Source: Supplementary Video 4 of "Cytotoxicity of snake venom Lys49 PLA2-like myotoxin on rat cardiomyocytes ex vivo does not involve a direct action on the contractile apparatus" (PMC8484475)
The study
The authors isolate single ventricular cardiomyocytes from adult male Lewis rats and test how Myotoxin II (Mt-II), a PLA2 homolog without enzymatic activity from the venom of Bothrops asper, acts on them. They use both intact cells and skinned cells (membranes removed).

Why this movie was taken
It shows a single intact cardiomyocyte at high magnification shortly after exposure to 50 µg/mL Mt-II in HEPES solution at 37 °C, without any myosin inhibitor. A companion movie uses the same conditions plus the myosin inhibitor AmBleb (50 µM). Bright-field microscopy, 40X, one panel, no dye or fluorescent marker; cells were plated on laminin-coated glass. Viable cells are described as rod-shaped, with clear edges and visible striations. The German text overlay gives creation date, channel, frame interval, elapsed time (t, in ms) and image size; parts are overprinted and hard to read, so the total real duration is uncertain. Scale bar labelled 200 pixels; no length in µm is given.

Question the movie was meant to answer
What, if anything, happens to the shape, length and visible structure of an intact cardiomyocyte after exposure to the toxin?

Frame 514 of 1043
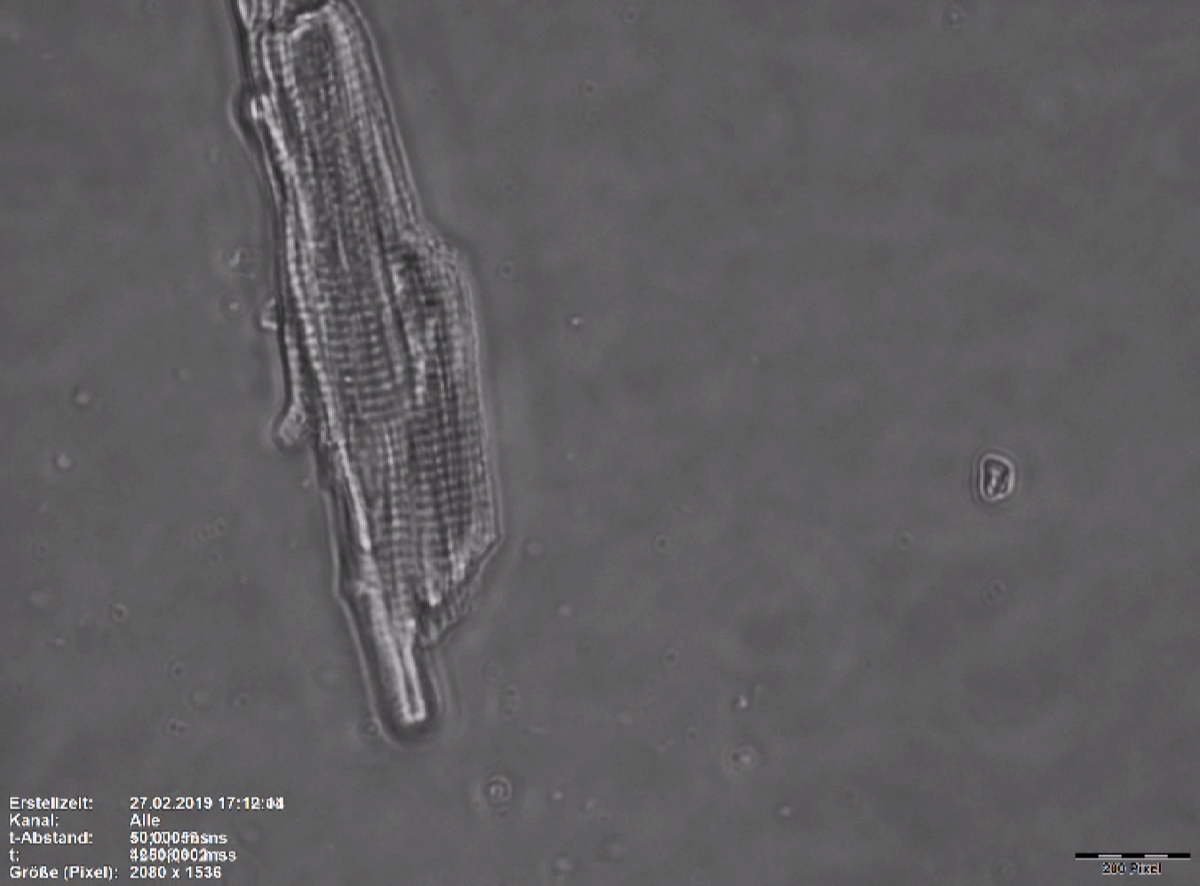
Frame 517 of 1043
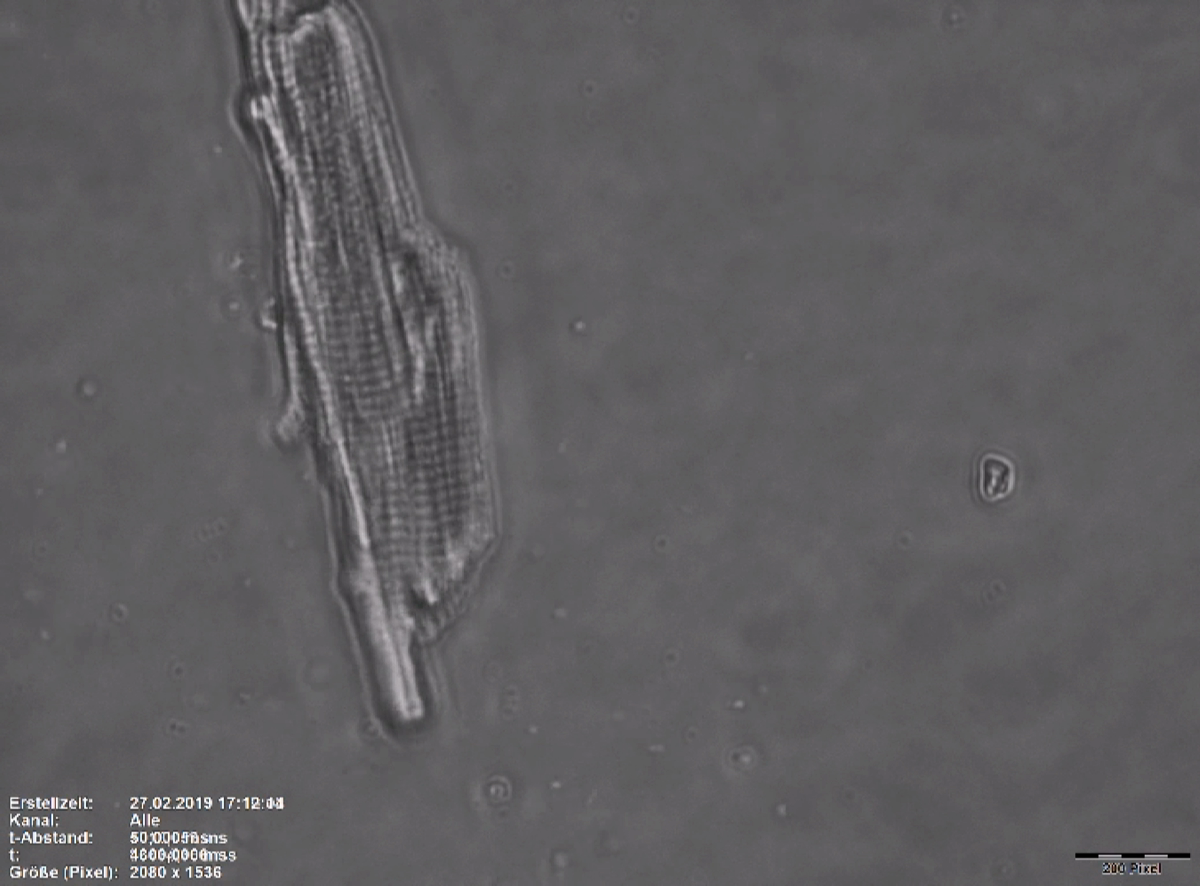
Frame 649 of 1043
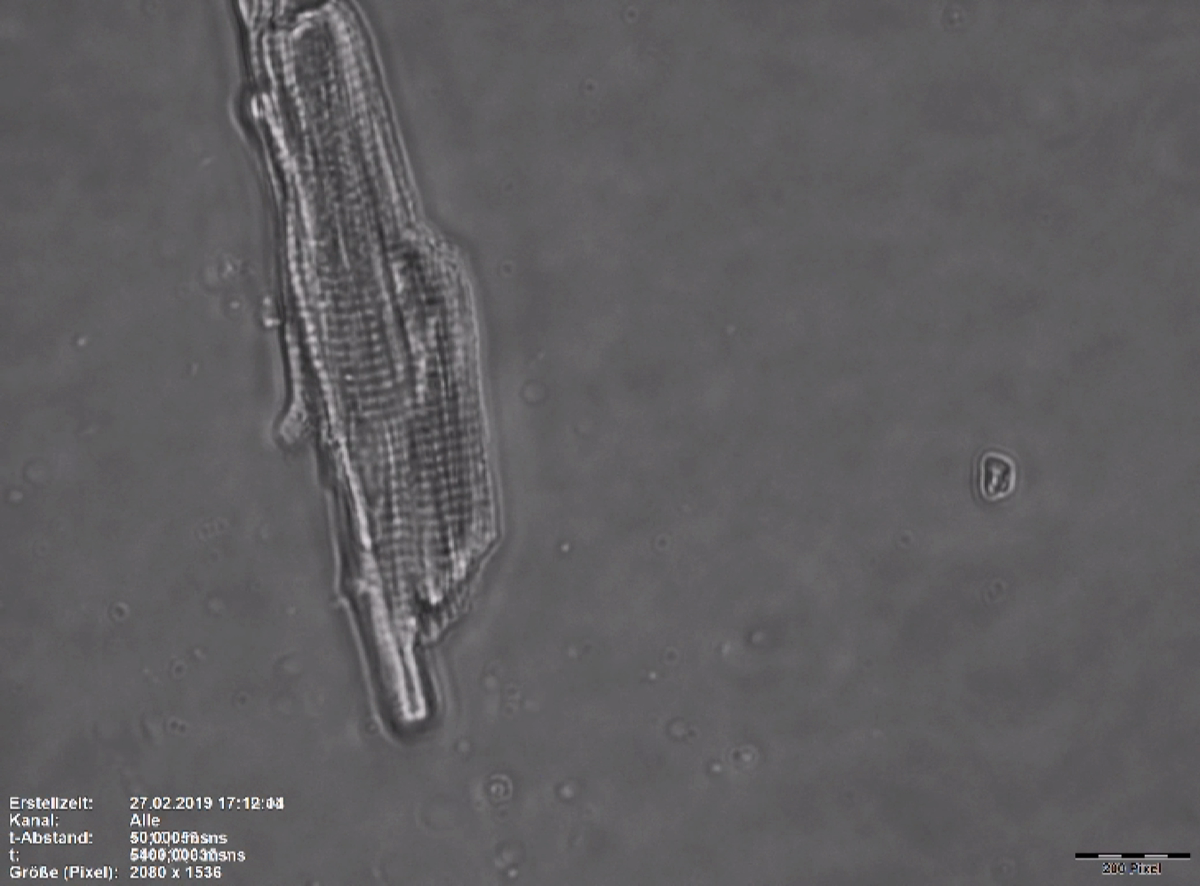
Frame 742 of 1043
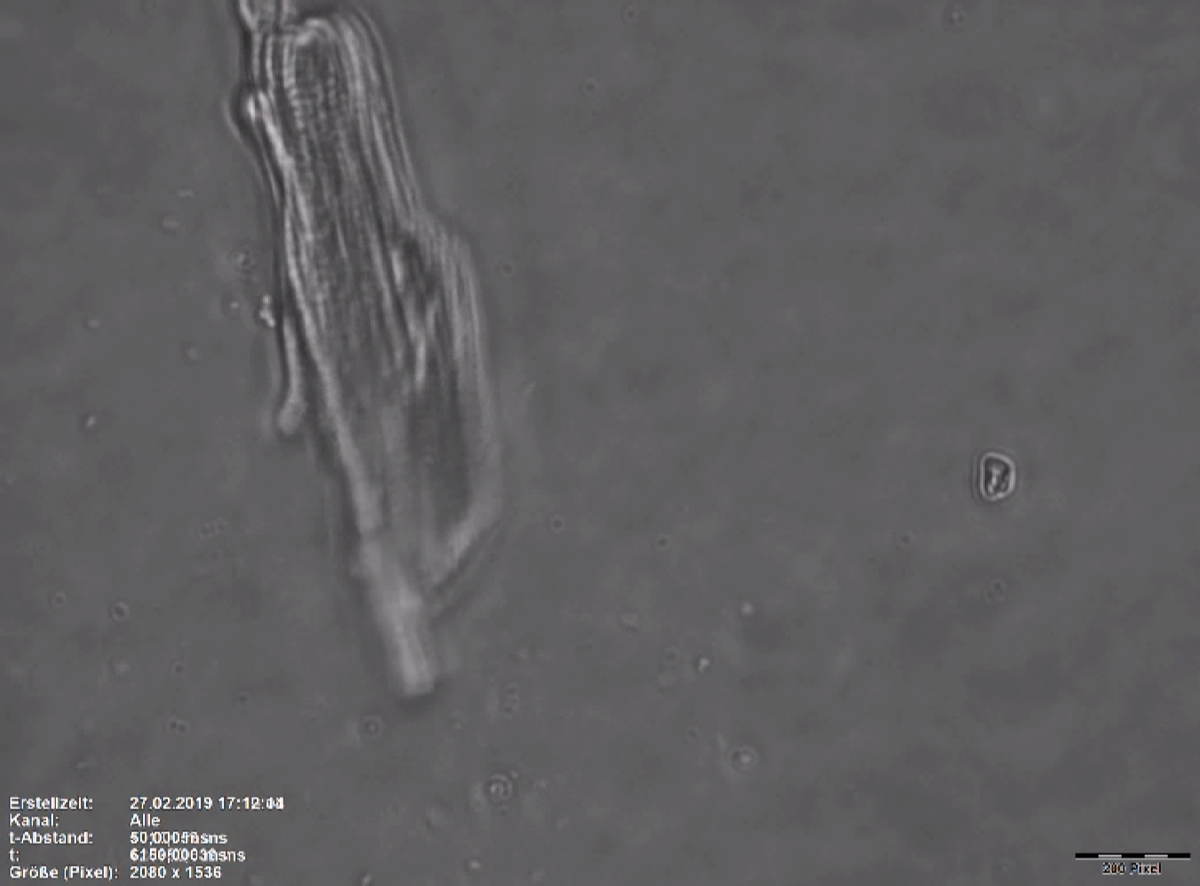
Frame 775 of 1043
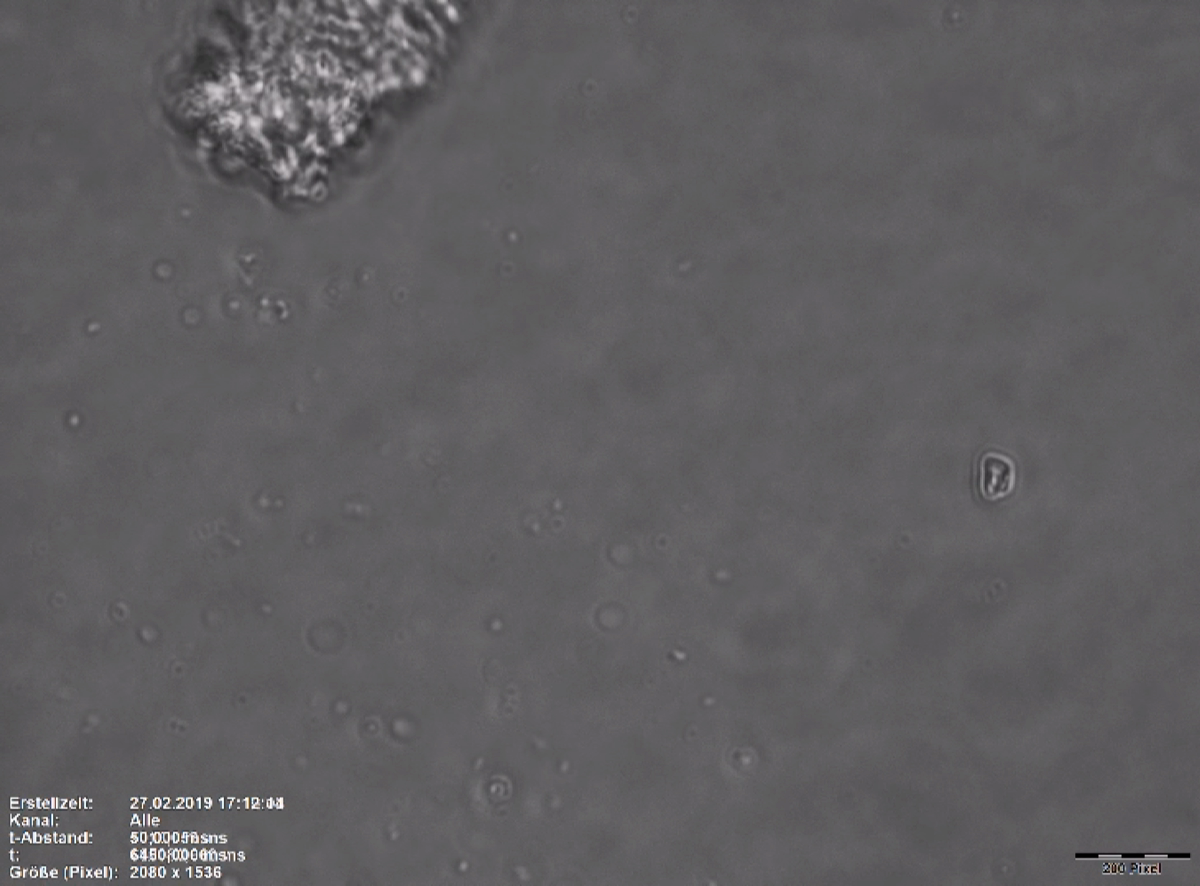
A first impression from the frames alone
A lasting soft phase precedes the collapse and differs from the earlier brief blurs. Seen: earlier blurs (frames 60, 327, 416) recover with the striations back in register. At frames 683 and 712 the free half is soft in both sheets, while the part near the field edge and the bath particle stay sharp and the tip has hardly moved. At 742 striations are lost over most of the lower cell and the end has drawn in. Inference: the cell may enter a separate pre-collapse state. Either many small, unsynchronised calcium releases make sarcomeres jostle without net shortening, or the free end peels off the laminin before large force appears. The second option would put loss of adhesion before contracture. Limit: repeated or blended images could lengthen the apparent phase.

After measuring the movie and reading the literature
The long "soft phase" is stretched by repeated frames
A poisoned heart cell that seemed to stay blurred for a long time before collapsing in fact became sharp again, then gave two soft camera pictures, one of them shown three times over in the movie file, and then collapsed.

What the claim needs but cannot be run here: calcium imaging, an adhesion readout, further cells at 40X and untreated cells. What could be run came out against a lasting phase.

The question was whether this one toxin-treated heart cell enters a distinct, lasting soft state before it collapses. The softness is real. At 679-683 and again from 709 the cell loses contrast while a particle and a ring spot elsewhere keep theirs, so the whole field did not go out of focus. But the interval is not one phase. Four of the four camera images between the two events, 685 to 703, are sharp. The stills at 683 and 712 caught two separate events, which meets the first reader's own refutation test.

The second event is also shorter than it looks. Images 721 and 727 are copies of 715, in cell and in bath alike. Such triple holds recur every 60 frames throughout the file and also made some earlier blurs look long. Bath particles move across a typical hold about as far as in one normal step, so hidden time is unlikely. Two soft images remain, 709 and 715, then 733, where the end has already drawn in about 17 pixels, then loss of striations at 739.

The best reading is repeated spontaneous twitches, the last running into hypercontraction. Twelve earlier events lost over a fifth of their contrast and recovered, and the thin finger is usually smeared along the cell axis during them. Not all measurements agree. Two strongly soft images in a row are unusual: 2 of 12 earlier runs at a loose cut, 0 of 12 at a strict one. Image 715 is soft further up the cell than any earlier event, without net shift or clear smear. Video compression does not explain this, since 15 equally low-noise images are sharp. A committed state lasting about a tenth of a second therefore stays possible, on two images of one cell. Peeling from laminin is untested; the free end already blurred most in earlier twitches.

The myosin-inhibited cells (two, Video 5) lack comparable whole-cell blurs, though one cell end fluctuates. Video 1 cannot test the claim.

The paper describes no soft phase, but reports twitching and, in paced cells, striation loss before a massive calcium rise. Spontaneous contractions before hypercontracture are reported with another snake phospholipase. Fig. 6b prints stills of this movie without comment on softness. Score low.

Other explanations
(1) A very brief committed state of unsynchronised sarcomere motion (calcium releases), about 11%. For: 715 is soft in panel, mid and top without net shift or strong axial smear; consecutive strong softness is unusual. Against: 2 unique images in 1 cell; earlier recovering events (175, 397, 625) also show isotropic panel loss with little shift; no calcium signal. (2) Free end peels off laminin before force, about 5%. For: free end blurs most and swings free at 753-771. Against: the same gradient is in the earlier recovering twitches, so the end was already loose; no adhesion readout. (3) Compression or blending causes the softness, about 2%. For: background noise drops at 715-731. Against: 15 sharp images have equally low noise (<0.75) and noise hardly predicts contrast (r = 0.16); two-neighbour blends give no consistent mixture. (4) Whole-field focus drift: not supported, particle and ring spot stay sharp; but debris beside the cell falls to 0.73 at 715, within its range in sharp images (0.70-1.26), so it is uninformative.

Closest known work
PMC8484475 (source, opened) is nearest: striation loss before the final calcium surge, and twitching; differs in being paced and read by FFT and Fura-2. PMC13705572 (opened, passages): another snake PLA2 on isolated rat cardiomyocytes; calcium fluctuations in some cells, then calcium rise with spontaneous contractions, then hypercontracture. Same order, different toxin, slower. PMC9842683 (opened, passages): saponin-permeabilised rat heart; waves with oscillatory contractions, then contraction bands. PMC10253216 (opened, passages): cobra cardiotoxins, calcium overload and hypercontracture. PMC9665944 found by search, not opened. Left as new: nothing established; at most two soft images just before one cell collapsed.

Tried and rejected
Whole-field defocus (particle and ring spot stay sharp). Compression as cause of the softness: tested and not supported (15 low-noise images are sharp), dropping my earlier suggestion. Blend of neighbours: no consistent mixture. Images hidden by holds: median across 12 holds resembles one step, individual holds vary. Sarcomere spacing: 12.2-12.5 px in soft and sharp images up to 715, no useful change. Blur direction: only partly decisive, some fits at the search limit. Video 1 as a repeat: confounded by focus and stage. Only every second frame was decoded, but each 6-frame camera image was sampled.

